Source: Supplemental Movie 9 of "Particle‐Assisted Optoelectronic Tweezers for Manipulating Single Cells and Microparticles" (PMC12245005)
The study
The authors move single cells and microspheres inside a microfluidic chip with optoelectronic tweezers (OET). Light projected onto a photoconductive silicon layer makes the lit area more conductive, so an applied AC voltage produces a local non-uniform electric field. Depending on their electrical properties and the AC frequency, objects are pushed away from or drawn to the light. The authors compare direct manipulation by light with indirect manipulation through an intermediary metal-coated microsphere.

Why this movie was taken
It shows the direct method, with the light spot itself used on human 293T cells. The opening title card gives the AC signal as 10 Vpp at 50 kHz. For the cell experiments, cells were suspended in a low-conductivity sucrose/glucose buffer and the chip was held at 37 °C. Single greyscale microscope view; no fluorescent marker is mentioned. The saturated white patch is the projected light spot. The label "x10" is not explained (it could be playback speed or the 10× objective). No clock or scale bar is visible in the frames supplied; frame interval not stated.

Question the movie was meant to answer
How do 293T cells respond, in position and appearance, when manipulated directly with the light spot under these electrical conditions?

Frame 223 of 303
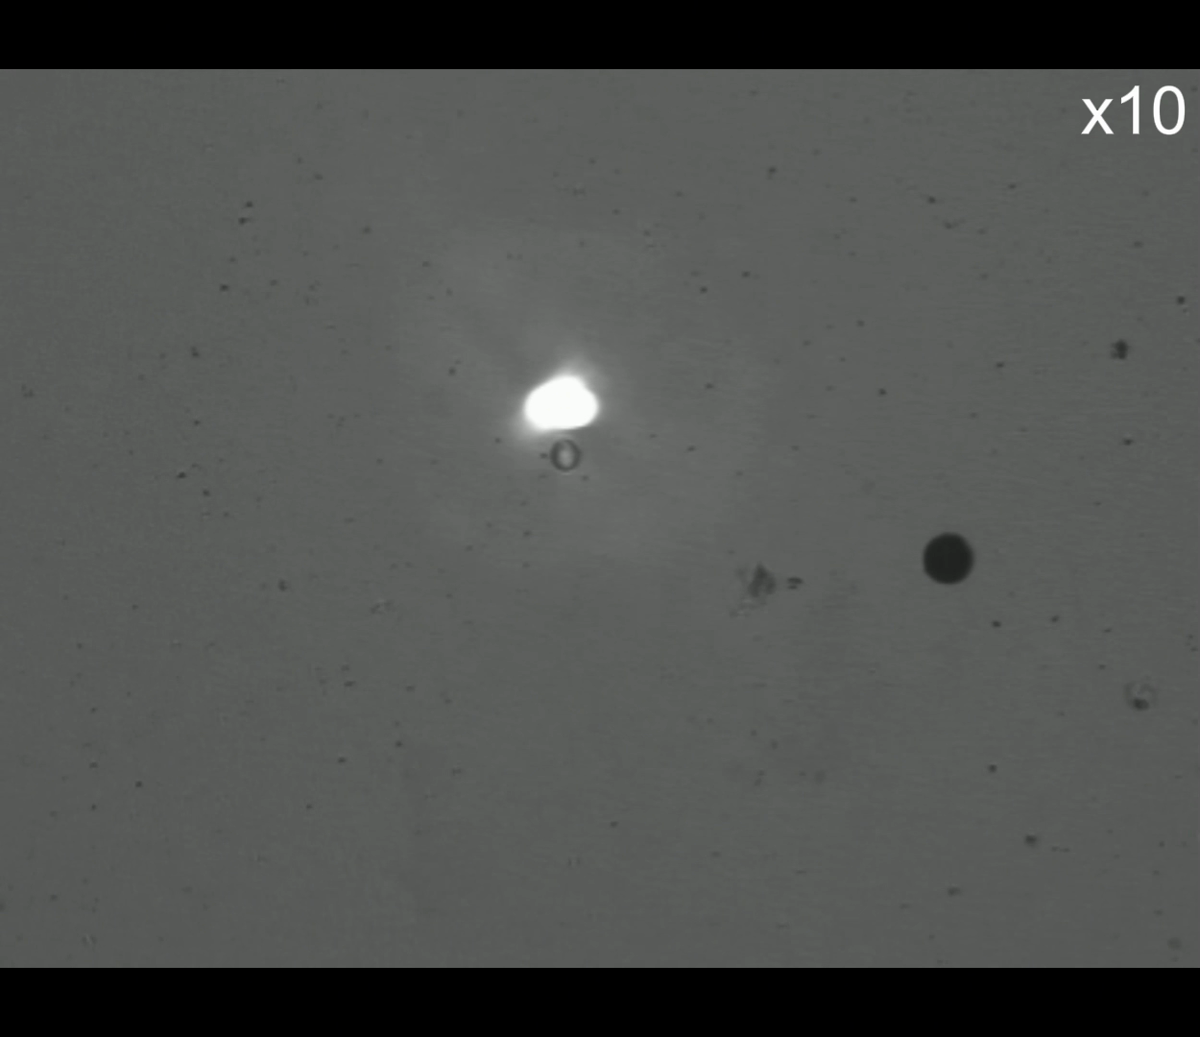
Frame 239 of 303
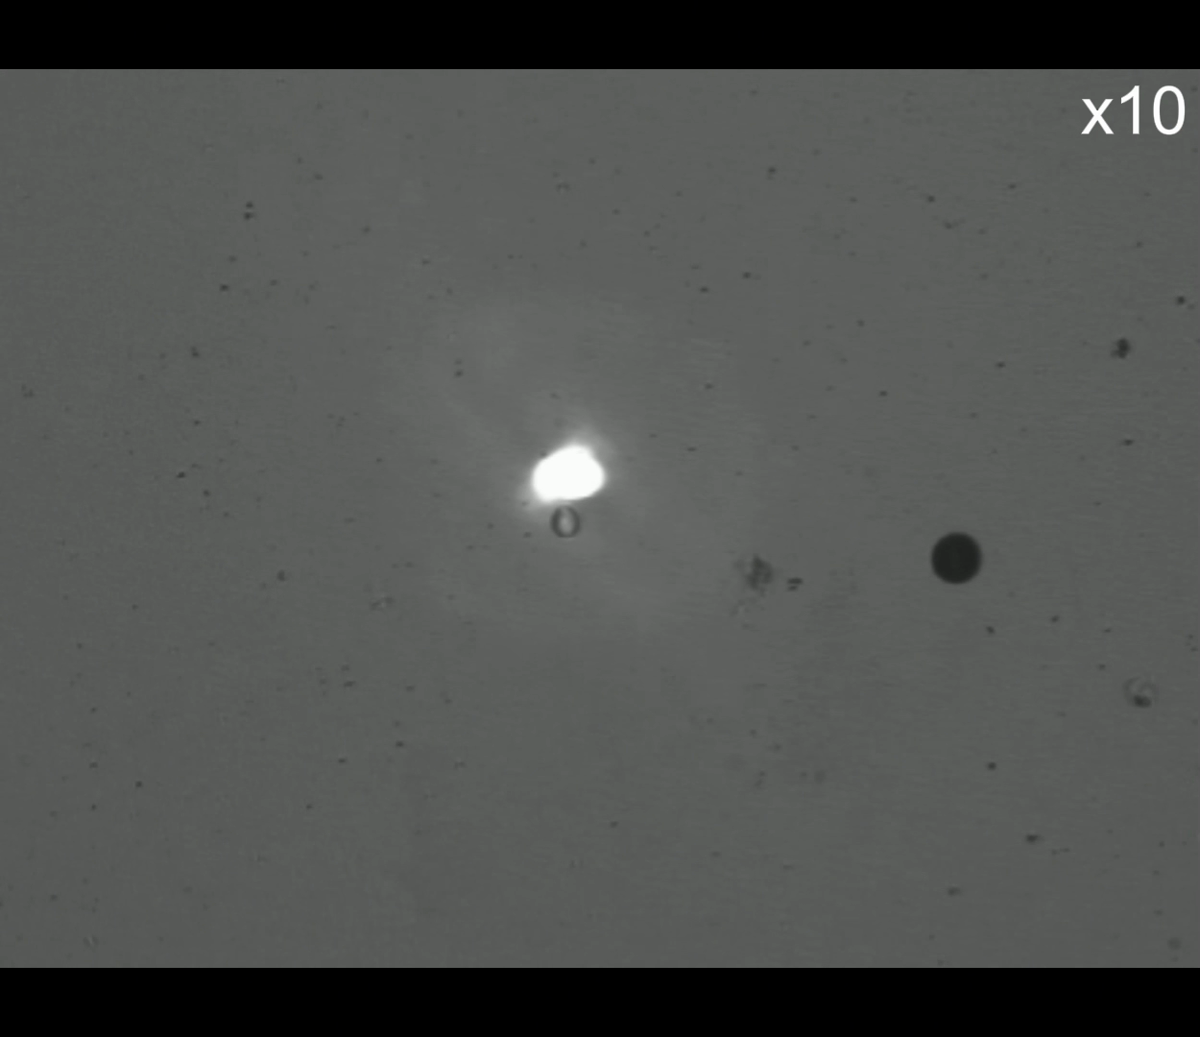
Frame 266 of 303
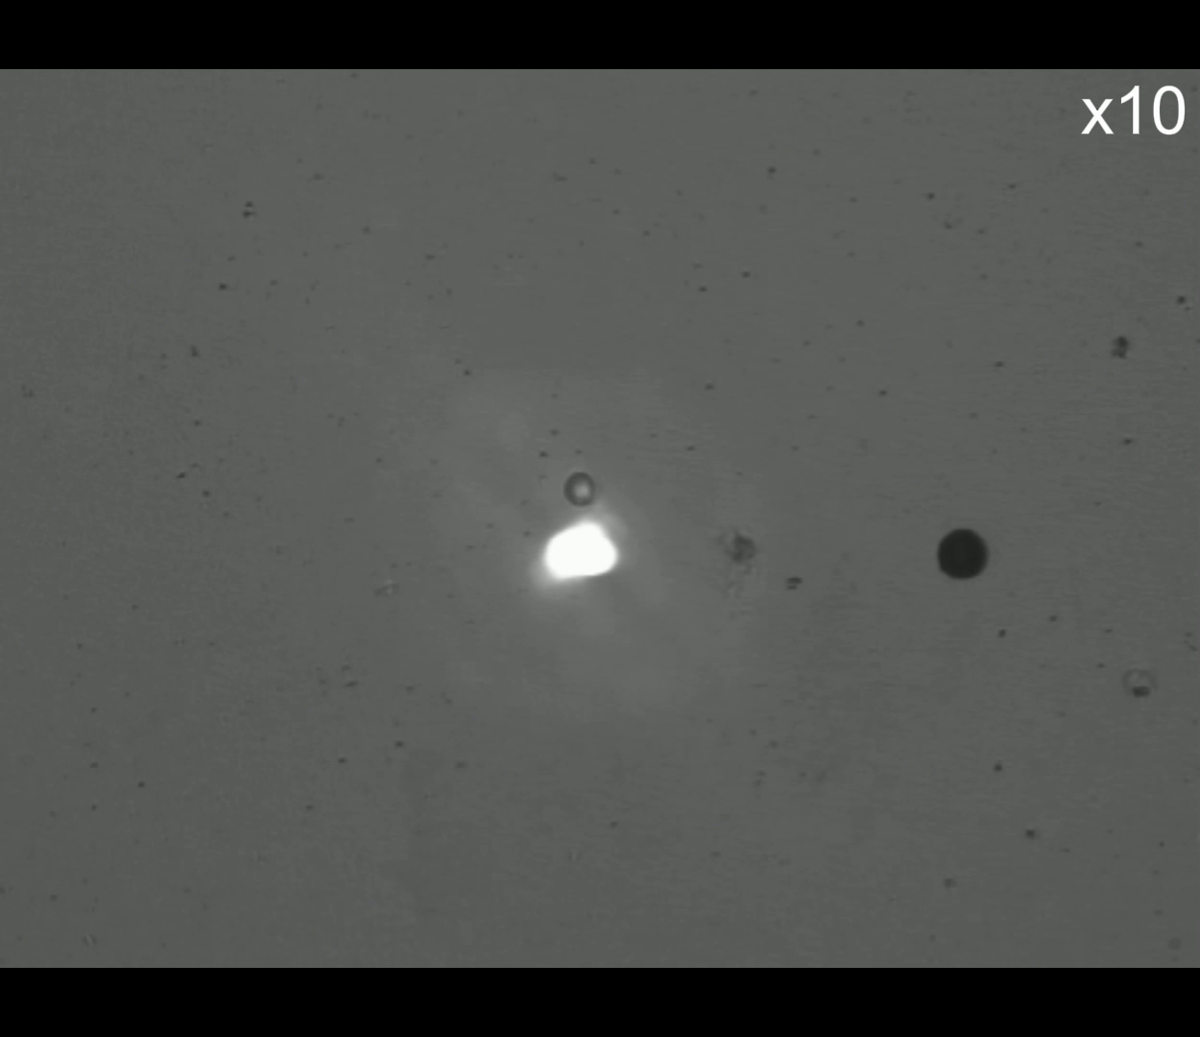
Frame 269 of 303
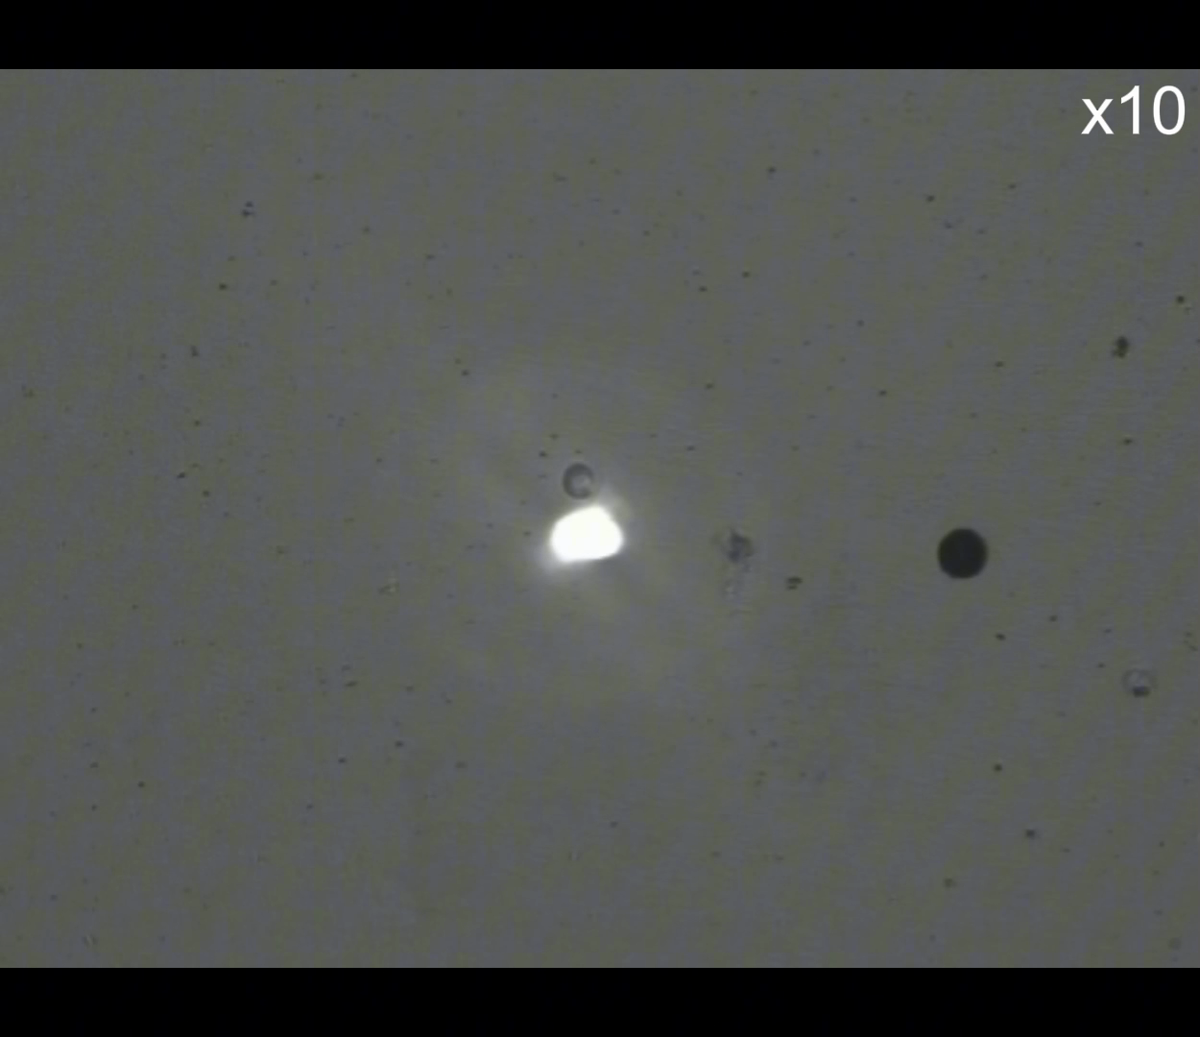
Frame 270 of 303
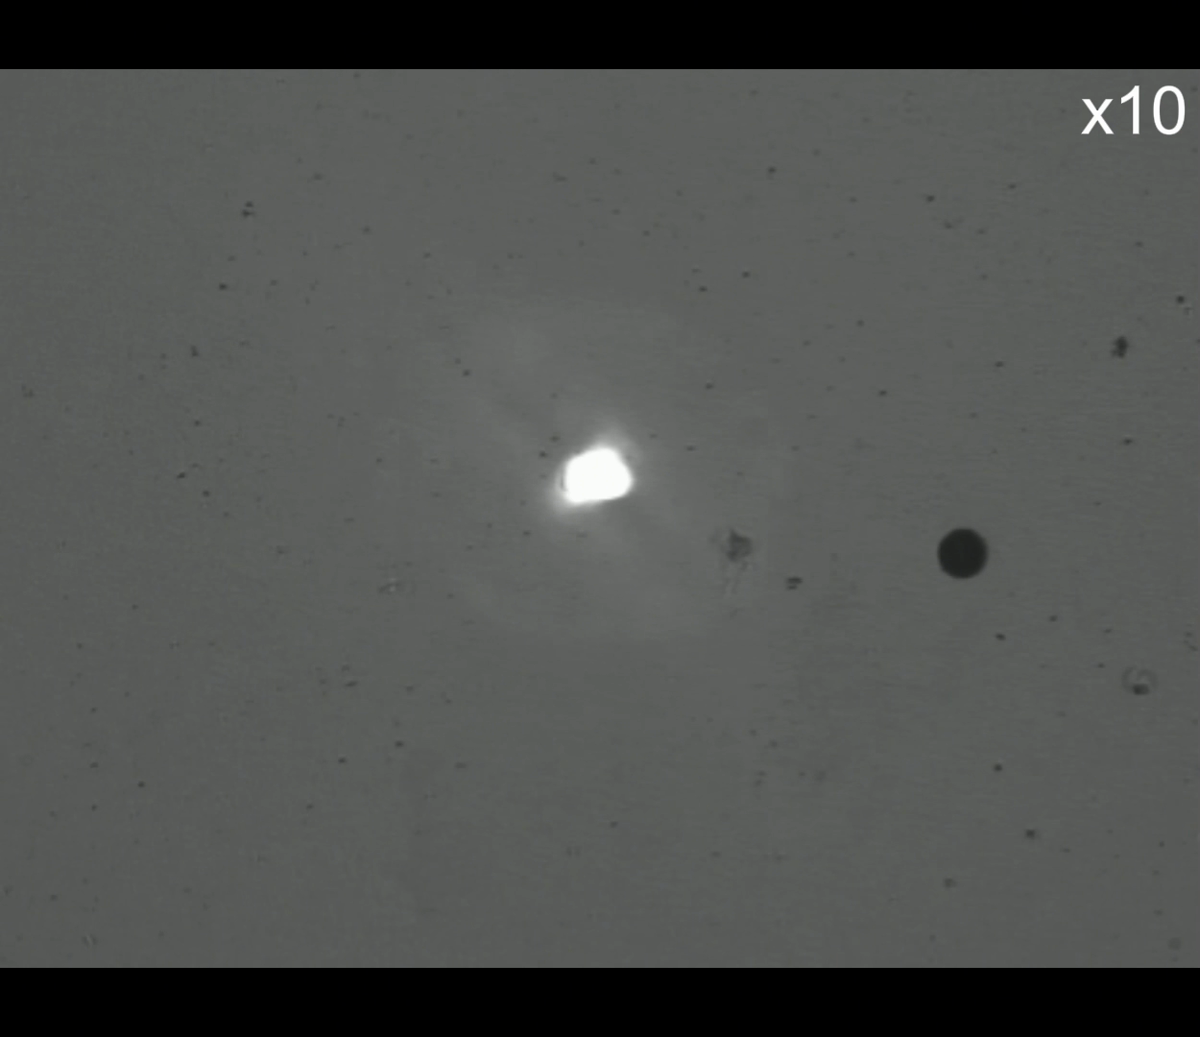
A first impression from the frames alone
The cell's response flips from repulsion to capture before any visible swelling, and the capture is brief. Frames and notes: after a long herding run the cell stops retreating at close contact, moves toward the light (about 250-251) and disappears under it (hidden at 259). It reappears on the opposite side (266), more than two diameters back along its path. By 266-268 it is edging away from the spot again, so the captured state lasted no longer than the covered interval. Established: an insulated cell in a more conductive medium is repelled, and a conductive membrane exposes the ion-rich interior and can make the force attractive. Inference: the reversal may be an electrical sign of membrane poration that precedes the optical signs, with the short capture reflecting ion run-down or resealing. The background does not mention a sign change at fixed frequency. If real, motion reversal could act as a label-free early warning of poration. Rivals are inward flow near the spot, a vertical displacement of the cell, and the operator moving the spot over a slow cell.

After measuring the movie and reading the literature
Cell's turn toward light coincides with wider disturbance
In one movie of one human cell, the cell turned back toward the light that had been pushing it, but a bead and debris far away lurched the same way in nearly the same frames, so the turn cannot be credited to a leaking membrane.

First, what is missing. The reading that membrane poration flipped the electrical force needs a dye, tracers, a record of the AC setting and repeats. None exists in this movie, which gives one event in one cell.

The movement is real. In 135 of 135 measured steps before frame 249 the herded 293T cell moved away from the spot, averaging 4.7 px per frame. At 249-251 it moved toward it for the first time, its lower edge retreating to frame 252 while the spot came down. An equally close approach at 210-214 had ended in escape. The vacated place was empty by 261, and the cell re-emerged at 264 two diameters back, having travelled with the spot. Whether it was attracted or caged inside the bright edge is hidden.

The optical timing is looser than claimed. Radius was unchanged at entry, uncertain at 264-265 because of glare, and 5-8% larger at 266-268; it later reached about 25% above baseline. Afterwards the cell retreated half as fast, then barely responded.

The main difficulty is the rest of the field. After jitter removal, debris about 200 px from the spot moved up 5.6 px between 249 and 252 and a bead about 400 px away 3.2 px, in the direction the cell turned; their largest shifts start at 250. The cell's visible approach, about 5 px, is no greater than the debris's. A membrane change in one cell cannot move a bead that far away; a flow pulse, bump or setting change could.

This is not decisive. The cell lost its repulsion one step before the bystanders' largest shift. A right-hand cell showed no jump. Debris was already drifting upward and shifted again at 279. And the cell travelled about 70 px by 264, against 5-16 px for the bystanders. So repulsion must have failed, and something then carried the cell. Poration, a setting change, or being pushed past the field maximum would each do.

Movie 10 shows repulsion at 50 kHz and attraction after a change to 250 kHz. A setting change in Movie 9 is possible but unproven. The source reports lysis and frequency-driven reversal, and Figure 5A shows only before and after. Optoelectronic lysis through poration and swelling is known, as is frequency-driven reversal. What is left as new is one confounded reversal at a stated fixed frequency. It does not support motion as an early warning of poration; it justifies repeating the experiment with tracers and dye.

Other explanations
1. Poration flips the force at fixed 50 kHz (about 27%; may coexist with a disturbance). For: theory allows it; loss of repulsion precedes the largest wider shift by one step; the cell swells soon after and later hardly responds (+0.6 px/frame at 273-277). Mean retreat also declined earlier, from 5.7 (114-129) to 3.6 px/frame (242-249) and separation from 59-65 to 47 px, which could be gradual membrane change or merely a different spot side and speed. Against: one cell, no dye, entry hidden, simultaneous bystander motion.
2. Still repelled, pushed across the edge and caged in the spot's interior (about 25%). For: the paper's simulation places maximum field at the spot edge. Against: never observed directly; field inside this spot unknown.
3. Spot moved over a slow cell: rejected for 249-252, since the cell's edge moved backward. It may fit the later passes at 270 and 279-283.
4. Local inward flow: weak. The bead moved mainly in y, not along the line to the spot; no tracers near the spot.
5. Vertical displacement: no abrupt change in radius or contrast at entry; not excluded while hidden.
6. Camera jitter: rejected. It was under 0.1 px at 249-252 and large only at 253.

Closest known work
Nearest opened: PMC4441254, Shape-Dependent Optoelectronic Cell Lysis (passages). Same: light-patterned AC field lyses cells by poration, swelling and loss of contrast. Differs: no change in force direction in the passages read. What would be left as new is only a reversal of motion at fixed frequency ahead of swelling, which is 1 confounded event here.
PMC6210972 (passages): MCF-7 cells switch between negative and positive DEP with hysteresis; driven by frequency sweep, not lysis.
PMC12245005 (source; passages): lysis and frequency-driven sign change in 293T cells, no fixed-frequency reversal found.
PMC5991112 (search listing only): U-turns as frequency crosses the crossover.
PMC6700080, PMC5802840 (search listings only): combined DEP and AC electroporation; not checked for reversal.
Eight searches listed no single-cell reversal during optoelectronic lysis; this covers open-access titles and abstracts only. That permeabilised cells change DEP response is established knowledge, from memory.

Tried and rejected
First cell tracker gave no output; replaced by a masked ring search and edge-circle fit. Locating the hidden cell from distortions of the spot outline: weak signal at 252-256, broad enlargement at 262, nearly nothing at 257-261, so no hidden path is claimed. First bead tracker locked on the frame border; replaced. First debris tracker jumped by patches and was discarded; a second was clipped at its 9 px window and replaced by the jitter-corrected one. Automatic speck linking gave a median shift of zero because most specks are stuck, and unreliable links among the rest; not used. Lower-edge values from 253 on are glare failures. One outlying post-lysis fit at 286 (radius 17.1 between 20.0 and 19.8) gives a spurious -2.3 px/frame step. An earlier wording that all bystanders moved together was too strong: the right-hand cell did not.

